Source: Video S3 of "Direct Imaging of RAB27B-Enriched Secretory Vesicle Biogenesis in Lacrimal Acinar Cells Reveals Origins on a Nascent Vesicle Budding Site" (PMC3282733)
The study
The authors express YFP-tagged Rab27b, a small GTPase found on secretory vesicles (SV), in primary rabbit lacrimal gland acinar cells. In culture these cells form clusters around a lumen, with the apical membrane facing it. They use carbachol (CCH) to trigger vesicle release, wash it out, and film what follows, with or without intact microtubules.

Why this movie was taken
It is the nocodazole condition; a separate movie shows cells without the drug. Live cells expressing wild-type YFP-Rab27b (green) were treated with nocodazole (33 µM, 60 min) to depolymerise microtubules, stimulated with 100 µM CCH for 15 min, washed several times, and imaged by confocal microscopy for the next 60 min in fresh medium with nocodazole. One fluorescence panel follows a title card. Playback is about 200 times real time; no clock is visible in the frames supplied. Scale bar 5 µm according to the caption. Red arrows were added by the authors; what they mark is not stated in the caption.

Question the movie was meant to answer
After stimulation and washout, what happens to Rab27b-labelled structures, and to the SV pool near the apical membrane, when microtubules are depolymerised?

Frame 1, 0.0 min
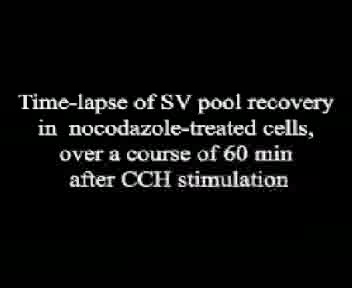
Lacrimal acinar cells make tear proteins, package them into secretory vesicles and store these beneath the apical membrane, which faces a lumen shared with neighbouring cells. Rab27b, a small GTPase, sits on mature vesicles in its GTP-bound form and recruits effectors that, in other secretory cells, link vesicles to motors, actin and the docking machinery. YFP-Rab27b should therefore report where the vesicles are, although overexpressed protein may also label other membranes or the cytosol. Carbachol activates muscarinic receptors, and the resulting calcium and protein kinase C signals drive vesicles to fuse with the apical membrane. To secrete again, the cell must rebuild its store from newly made Golgi carriers, recycled membrane, or both.

In epithelia, microtubules usually run with their minus ends toward the apex, so dynein could carry such carriers there. Nocodazole removes these tracks and also scatters the Golgi, so a failure to refill could reflect lost transport, impaired vesicle formation, or both.

This frame is only a title card, announcing pool recovery over 60 min, so no cell is visible yet. By the protocol, the cells have already been stimulated and washed without microtubules; how far their apical pool was depleted remains to be seen.

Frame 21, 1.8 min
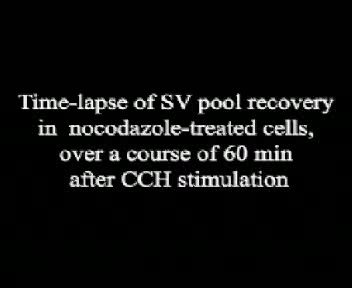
The acinar cells are still not in view: the title card stays up for this whole interval, so it says nothing about the vesicle pool, either for or against recovery. The 1.8 min counted so far is also not biological time, since it comes from frame number while only text is showing; recovery should be timed from the first fluorescence frame.

That first frame will matter as the baseline. If carbachol emptied the store despite the lost microtubules, Rab27b should be sparse beneath the apical membrane, with label perhaps dispersed in the cytoplasm. If a dense rim of vesicles still surrounds the lumen, release was probably incomplete, and little later change could not be read simply as failed refilling. Vesicles already close to the apical membrane could probably still fuse without long-range tracks, so some depletion would be expected.

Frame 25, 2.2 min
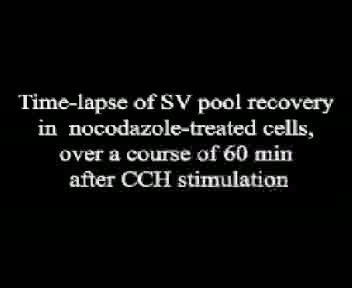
The acinar cells remain out of view, because the title card fills this interval too. Nothing can be said yet about Rab27b, the state of the lumen or the size of the vesicle pool, and the recovery clock still has not started.

Once the cells appear, how the labelled structures move may tell as much as where they sit. With microtubules depolymerised, vesicles would be expected to lose long, directed runs toward the apex and to jitter locally, or to creep along actin, on which Rab27 effectors can engage myosin motors in other secretory cells. Long, straight runs would instead suggest that some nocodazole-resistant microtubules survived. Label that gathers near the lumen without such runs could come from short-range capture or from membrane retrieved locally after fusion, so it would not by itself show that a normal vesicle store had been rebuilt.

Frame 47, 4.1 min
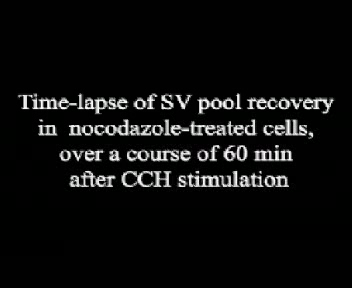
The acinar cells are still hidden behind the title card, so this interval shows nothing about Rab27b or the apical vesicle pool, and recovery should still be timed from the first fluorescence frame.

One earlier reading needs loosening: a dense Rab27b rim in that first frame would not necessarily mean incomplete release, because some refilling could have happened during the washes. The movie as described also includes no view of these cells before carbachol, so the extent of depletion can only be inferred.

The label has its own limit. After a vesicle fuses, Rab27b may linger on the apical membrane, or it may hydrolyse its GTP and be extracted into the cytosol by GDI, as is known for Rab proteins generally. A smooth line at the lumen could therefore be membrane-bound Rab27b, whereas separate rings or spots beneath it would be better evidence for stored vesicles.

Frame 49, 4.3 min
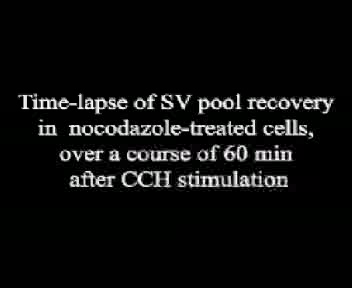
The acinar cells are still hidden behind the unchanged title card, so this interval adds no evidence about Rab27b or the apical vesicle store, and the recovery clock has not started.

One point from the protocol will affect how the first fluorescence frame is read. The cells spent 60 min in nocodazole before carbachol, so the drug may already have shrunk or dispersed the store before any vesicle was released. A sparse apical zone could therefore reflect secretion, earlier loss of vesicle supply or retention, or both, and without a pre-stimulus view this movie alone cannot separate them. What it can test is the later trend: whether Rab27b-labelled structures build up beneath the apical membrane, stay scattered, or enlarge and cluster elsewhere in the cytoplasm.

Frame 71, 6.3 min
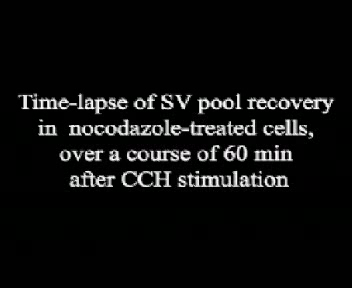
The acinar cells are still out of view behind the unchanged title card, so this interval shows nothing about Rab27b or the apical vesicle store, and recovery should still be timed from the first fluorescence frame.

One detail of the protocol bears on what follows. Nocodazole acts reversibly, and in many cell types microtubules regrow within minutes once it is removed, so having the drug in the imaging medium should keep the tracks from reassembling during the 60 min of recovery. The background does not say whether the washes also contained it. If they did not, some microtubules could have regrown briefly, and a few vesicles might have reached the apex before filming began. This is only a possibility, and these frames cannot test it.

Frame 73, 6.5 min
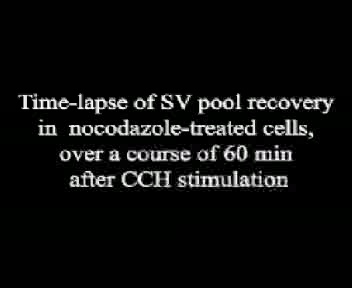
The acinar cells are still out of view behind the same title card, so this interval shows nothing about Rab27b or the apical vesicle store, and recovery should still be timed from the first fluorescence frame.

One more limit applies when the cells do appear. A confocal movie follows a thin slice of the cluster, whereas the lumen and the vesicles around it extend above and below that slice. Rab27b-labelled structures that appear or vanish near the apical membrane could therefore have formed or fused, or simply have moved through the focal plane. A sustained trend around the whole lumen, with the cell outlines staying steady, would be stronger evidence for refilling, or for its failure, than the fate of any single vesicle.

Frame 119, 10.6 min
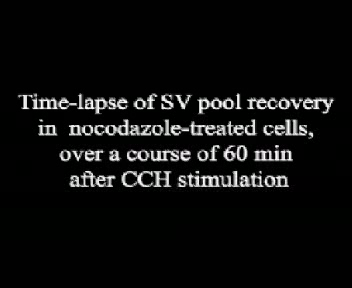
The acinar cells are still out of view behind the unchanged title card, so this interval shows nothing about Rab27b or the apical vesicle store, and recovery should still be timed from the first fluorescence frame.

One further point bears on how any later trend is read. The size of the apical store reflects arrival minus release, and carbachol washout is meant to end the release side: muscarinic calcium signals generally decay within minutes once agonist is removed. If the washes worked, a store that stays sparse would point to poor supply or poor retention rather than to continued stimulated secretion. Some basal fusion probably continues, however, and Rab27b fluorescence alone cannot measure it.

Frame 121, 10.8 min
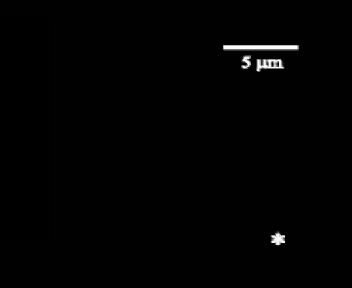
The title card has given way to the imaging panel, but the acinar cells still show no Rab27b signal: only the scale bar and an asterisk are visible. Complete darkness, without even faint cytosolic label, is more likely a blank transition frame than loss of YFP-Rab27b, since released protein would remain in the cell as a diffuse haze. It should not be read as an emptied vesicle store, and the recovery clock still waits for the first fluorescence.

The asterisk probably marks the lumen, as is common in acinar images, although the background does not say so. The scale bar makes the field only about 22 µm across, roughly one or two acinar cells, so individual large secretory vesicles should be resolvable. If the asterisk does mark the lumen, it lies near the edge of this field, so my earlier test of a trend around the whole lumen may have to be limited to one stretch of apical membrane.

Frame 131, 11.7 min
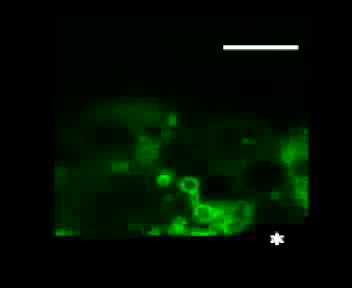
The acinar cells come into view at last, still holding Rab27b-labelled vesicles after carbachol and washout, so the recovery clock starts here. A dense cluster about 3-4 µm wide lies near the asterisk. Beside it is a clear ring roughly 1.3 µm across, as expected when Rab27b coats the membrane of a large vesicle but not its contents. A thin labelled bridge joins ring and cluster: possibly a tubule or a vesicle-vesicle fusion neck, or just small vesicles lined up below the resolution of this blocky image.

If the asterisk marks the lumen, the near-apical zone is not empty, but label is patchy rather than a continuous rim. That fits partial depletion, vesicles stranded without microtubules, or membrane retrieved after compound fusion; one frame cannot separate these. The faint haze between structures is probably cytosolic Rab27b. The imaged area is nearer 17 µm wide than the 22 µm I gave, and the asterisk sits at its very edge, so most of the lumen may lie outside it.

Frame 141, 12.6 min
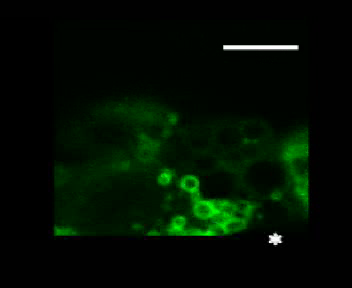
The acinar cells keep their Rab27b-labelled vesicles almost exactly in place over this minute, with no directed run toward the lumen and no sign of fusion or refilling. That fits vesicles that have lost their microtubule tracks, but packed or actin-held vesicles could be equally still, and a minute is short.

The near-apical cluster now resolves into closely packed rings, several about 1-1.4 µm across. They emerge as the compressed image sharpens, so they were probably there from the start and are not newly made. My earlier "dense cluster" is therefore better described as crowded, large Rab27b-coated compartments, either vesicles pressed together or products of vesicle-vesicle fusion.

The bridge between the isolated ring and the cluster also persists, making a chance alignment of freely drifting vesicles less likely; a tether or a membrane connection remains possible. Larger round voids nearby, up to about 2.5 µm, lack a bright Rab27b coat and may be vacuoles or other organelles.

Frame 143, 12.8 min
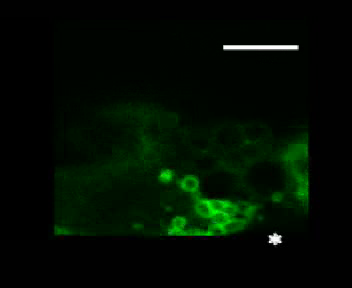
The acinar cell's large Rab27b-coated compartments stay where they were over these roughly 12 s. The isolated ring and its bridge to the cluster persist, and a smaller labelled vesicle nearby shifts by only about 0.2 µm, which is local jitter rather than transport toward the lumen.

Inside the near-apical cluster the pattern of rims has changed: at least three or four adjoining compartments can now be made out where the label was partly merged. Crowded vesicles may be jostling or tilting through the focal plane, which needs no microtubules. No rim is clearly lost or joined to another, so this is not evidence of fusion, and frame-to-frame compression could account for some of it.

The fainter label deeper in the cell dims, and a small spot there disappears, but the image turns blocky in the same places. That should not be read as vesicles leaving or as Rab27b coming off membranes unless it lasts.

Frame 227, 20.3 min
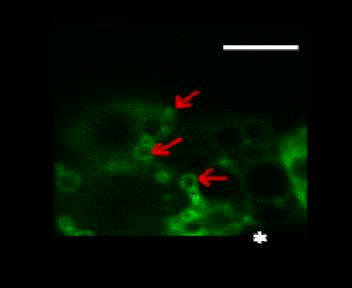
The acinar cell loses the orderly vesicles nearest the asterisk while Rab27b-coated compartments come into view deep in the cytoplasm. Until about 17 min the packed rings hold their places. By 19 min the rims in the luminal half of the cluster have blurred away, and by 20.3 min a dimly outlined space over 2 µm wide, wider than any ring before it, is beginning to show there. Label in this half falls by about half, while the rest of the cluster, the isolated ring and the chain beside it keep clear label. Vesicle-vesicle fusion and loss to the apical membrane would fit: Rab27a vesicles in lacrimal cells fuse with each other and then become fewer during carbachol (PMC7914720). Here carbachol is already washed out and no pair is caught merging, so this remains a guess.

A focal shift is the main alternative. From 18 to 20 min rings and spots up to about 1 µm wide sharpen some 10 µm from the asterisk, and a ring of about 1.5 µm clears at the far edge. None is seen travelling there. The deep label was bright until 12.6 min and weak from 12.8 to about 18 min, too long for compression alone, so these are more likely returning to focus than newly formed.

The isolated ring stays put, about 6 µm from the asterisk, and its bridge now contains small bright bodies, favouring a vesicle chain over a smooth tubule.

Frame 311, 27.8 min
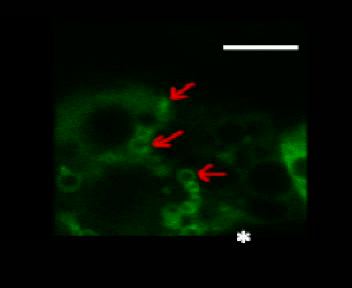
The acinar cell's Rab27b-coated compartments remain stranded away from the apex, while the label nearest the asterisk keeps falling. The deep ring pair and upper spots stay about 9-10 µm from the asterisk, and the isolated ring about 6 µm. Marked structures shift together by roughly 0.5 µm, which fits tissue or stage drift rather than vesicle transport, with no run toward the lumen. This supports lost long-range delivery, though without the untreated movie it cannot be pinned on microtubules.

Beside the cluster, the hollow left where rings had been packed becomes clearly outlined by 21-24 min, about 2.5 µm long and 1.5 µm across. It then blurs, and by 27 min only a diffuse patch is left. A large compartment made by fusion could have emptied into the lumen and collapsed, or an infolding of apical membrane could have left the focal plane. Either way the luminal half loses about another third of its label, so the apical zone shows no refilling. The diffuse label in the neighbouring cell stays steady, so bleaching is unlikely to be the main cause; defocus remains possible, as a smaller vesicle below the ring pair blurs too.

The bridge now resolves into a string of touching small rings, strengthening the vesicle-chain reading. Rab27b effectors or actin could tether them; no ring is seen fusing with another. Deeper in, two separate spots become one elongated patch by about 25 min, through clustering, fusion or blur.

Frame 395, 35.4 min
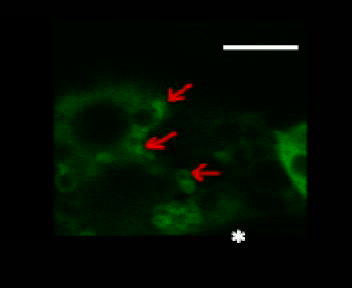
The acinar cell's vesicle chain parts while its deeper vesicles remain stranded. From about 30 min the chain thins to a thread, and by 31.8 min it has parted, leaving the former isolated ring paired with one smaller ring, and an unlabelled gap below. At the same moment the near-apical cluster changes from a loose arc into a compact group of small rings about 3 µm wide. The lower chain vesicles may have been drawn into it by actin or membrane tethers, neither needing microtubules, or may have left the focal plane; that both changes come together suits either reading. No rim is seen fusing. Separation into rings suits weakly tethered vesicles better than one continuous tubule, though a tubule could also be severed.

This is local rearrangement, not refilling: the paired ring stays about 5-6 µm from the asterisk and the deep structures about 9 µm, once shared drift is allowed for. Mean label in the near-apical zone falls by a further fifth. The neighbouring cell's diffuse label does not fall, so bleaching alone does not explain this; rims elsewhere also soften, so defocus probably contributes.

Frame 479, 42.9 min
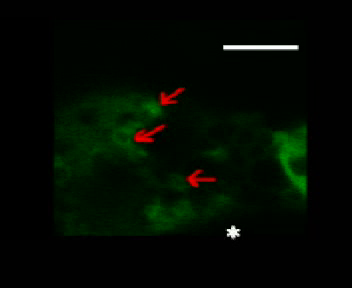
The acinar cell still shows no delivery of Rab27b vesicles to the apex. Allowing for shared drift, the deep structures remain about 9-10 µm from the asterisk and the lower ring about 5 µm, so long-range transport appears absent, as expected without microtubule tracks.

The near-apical cluster loses its compact ring pattern at about 36 min. A faint upright strand then reaches from it toward the lower rings until about 38 min, much as the chain did before. The chain may have reformed, but it is simpler to suppose that part of it had been out of focus, so its earlier parting need not have been a true break.

The lower pair of rings becomes a single ring by 39.0 min, then fades almost to haze. Fusion is possible, but the remaining ring is only about 1.1 µm wide, with no clear enlargement, so one vesicle leaving the focal plane is at least as likely. Around 41 min a ring of a little over 1 µm emerges in the deep patch, probably brought into focus rather than newly formed: in the same interval the large unlabelled void beside it, perhaps a nucleus or vacuole, shrinks from over 3 µm to about 1 µm. If the void is a round body that did not itself shrink, the focal plane moved by more than a vesicle's width.

The near-apical label is now down to about a third of its starting level. The neighbouring cell stays bright, which argues against bleaching, but this focal change means the loss cannot be read simply as release.

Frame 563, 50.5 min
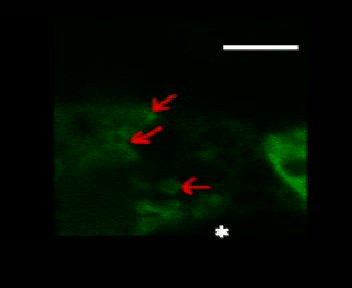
The acinar cell keeps its stranded Rab27b vesicles rather than losing or delivering them. The lower ring, almost gone at 42.9 min, is clear again by 45.4 min at about 1.2 µm and persists to 50.5 min. Its fading was therefore probably a focal change, which strengthens that reading over membrane loss, although the earlier pair-to-single change remains unexplained.

A thin, curved strand of label, clearest at 45-48 min, runs from the deep patch along the edge of a large dim oval, perhaps a nucleus, and ends close to the lower ring. No vesicle is seen moving along it. It may be a tubule, or the margin of the labelled cell against its weakly labelled neighbour. If it is a margin, the arrowed structures lie along one cell's border, and not all of them need belong to the cell that holds the near-apical cluster.

The near-apical cluster sharpens into linked, irregular rims, and a blurred patch closer to the asterisk resolves into two small bodies. Its overall label stays level, so these look like existing compartments returning to focus rather than refilling, though local capture is possible. Meanwhile the deep upper spot dims in place.

The whole group, including the brightly labelled neighbouring cell, drifts by about 0.6 µm, and the asterisk follows only part of that drift. The lower ring ends 4.5-5 µm from it, but this small approach is not evidence of transport. About 39 min into imaging, long-range apical delivery remains undetected, consistent with lost microtubule tracks.

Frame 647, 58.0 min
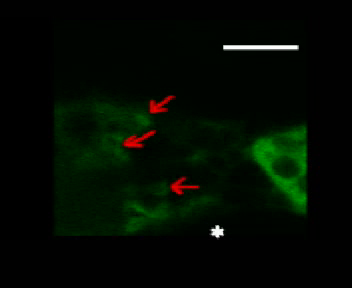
The acinar cell's Rab27b vesicles remain stranded about 46 min into imaging. Both deep structures stay about 9 µm from the asterisk and the lower ring 4.5-5 µm, so the slight approach seen earlier has not continued. Both cells shift together by roughly 0.5-0.8 µm, mostly as shared drift. This persistent lack of apical progress fits lost microtubule tracks, although impaired vesicle formation after Golgi scattering could also limit the supply.

Near the asterisk, the two small bodies merge by about 54 min into a faint oblique band roughly 2.5 µm long. They may have fused or spread along the apical membrane, or the focal plane may have cut a curved surface edge-on. With no vesicles seen arriving, the band is not evidence of refilling. The cluster thins into branching rims and the lower ring fades again, but it has recovered from such fading before, so neither shows release. The neighbour stays bright around a void of about 1.8 µm, small for a mid-level nuclear section and possibly a vacuole.

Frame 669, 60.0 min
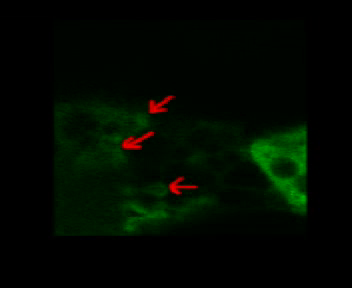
The acinar cell ends about 48 min of imaging with its Rab27b vesicles still stranded. The lower ring, nearly lost at 58.0 min, is outlined again by 60.0 min as a slightly elongated compartment about 1.4 µm long. This second return in the same place makes a vesicle drifting in and out of focus more likely than one that fused. It is still 4.5-5 µm from the asterisk's last position, and the dim deep structures are still about 9 µm away.

The branching near-apical cluster and the oblique band beside it also persist without visible arrivals, and the mean label there has stayed near a third of its starting level since about 43 min. The band follows the cell edge that faces the asterisk, so its continuity fits Rab27b on apical membrane better than a row of stored vesicles, though neither is proven. Overall, vesicles rearrange locally but do not rebuild a dense apical store here, as expected without microtubule tracks, although reduced supply remains possible.

The neighbour's largely diffuse, probably cytosolic label is as bright as at the start or brighter. Because such label depends little on exact focus, it is a useful check that bleaching does not explain most of the near-apical loss, although a soluble pool can be replenished from outside the focal plane; defocus cannot be excluded in this way.

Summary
Lacrimal acinar cells store tear-protein vesicles beneath the apical membrane, release them after muscarinic stimulation, and must then rebuild the store. Microtubules probably help carry new vesicles apically; here nocodazole removed them. The first 11 min show only titles or a blank panel. At 11.7 min, after washout, Rab27b coats crowded large compartments near the presumed lumen (asterisk), an isolated ring and scattered deeper structures. At 17-20 min the packed rings nearest the lumen blur; a hollow about 2.5 µm long replaces them and fades by 27 min. Deep structures sharpen around 20 min where label already lay at 11.7 min, so new formation is uncertain. The chain joining ring and cluster parts at 31.8 min, but a strand in its place at 36-38 min suggests a focal change. By 43 min near-apical label is about a third of its starting level, and it stays there to 60.0 min as a branching network and a band. Fusion, release and vesicle arrival are never directly seen.

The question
Partly answered. Without microtubules, Rab27b-labelled structures persist and rearrange locally, but near-apical label falls and no dense pool is rebuilt. The lower ring and upper deep spot, both marked by arrows, stay about 4.5-5.5 µm apart, with no directed runs. This spacing is safer evidence than distances to the asterisk, which moves relative to the cells and is absent at 60.0 min. In the drug-free companion movie, a ring that appears deep in the cell moves about 3 µm over roughly 20 min to join a crowded near-lumen group, with slow movement there too; the contrast is final position, not speed. In companion reconstructions, resting nocodazole-treated cells still hold crowded rings, so the drug alone need not empty the store; after 60 min of recovery treated cells keep many scattered vesicles besides a near-lumen cluster. Steady label in the neighbouring cell argues against bleaching. The movie cannot show how far carbachol depleted this store, exclude defocus, or separate lost transport from reduced supply. If the fluorescence segment spans the stated 60 min, true intervals are about a quarter longer than labelled.

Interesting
1. Packed rings nearest the lumen give way to one hollow at 19-24 min, which then disappears. Vesicle-vesicle fusion, known for Rab27a vesicles in carbachol-treated lacrimal cells (PMC7914720), could continue after washout, or the focal plane may have moved. Confidence is low. Test with fast z-stacks, a content marker and a lumen-accessible dye.

2. Rab27b compartments about 1-1.4 µm wide sit in clusters and a chain that disappears and partly returns. A thin curved strand also runs toward the lower ring at 45-48 min. These could be tethered vesicles, a tubule or a cell margin; the chain is fairly certain, the rest is not. Test with a membrane marker, electron microscopy, and actin or effector disruption.

3. The neighbouring cell carries strong, largely diffuse label around an unlabelled void, with few distinct vesicles. It may overexpress Rab27b, hold it in GDI-bound form, or contain fewer vesicles. Uneven expression is likely, as only about 40-50% of such cells expressed virally delivered Rab27a (PMC7914720). Test by comparing expression level, endogenous Rab27b staining, GTP-locked and GDP-locked mutants, and a vesicle content marker.

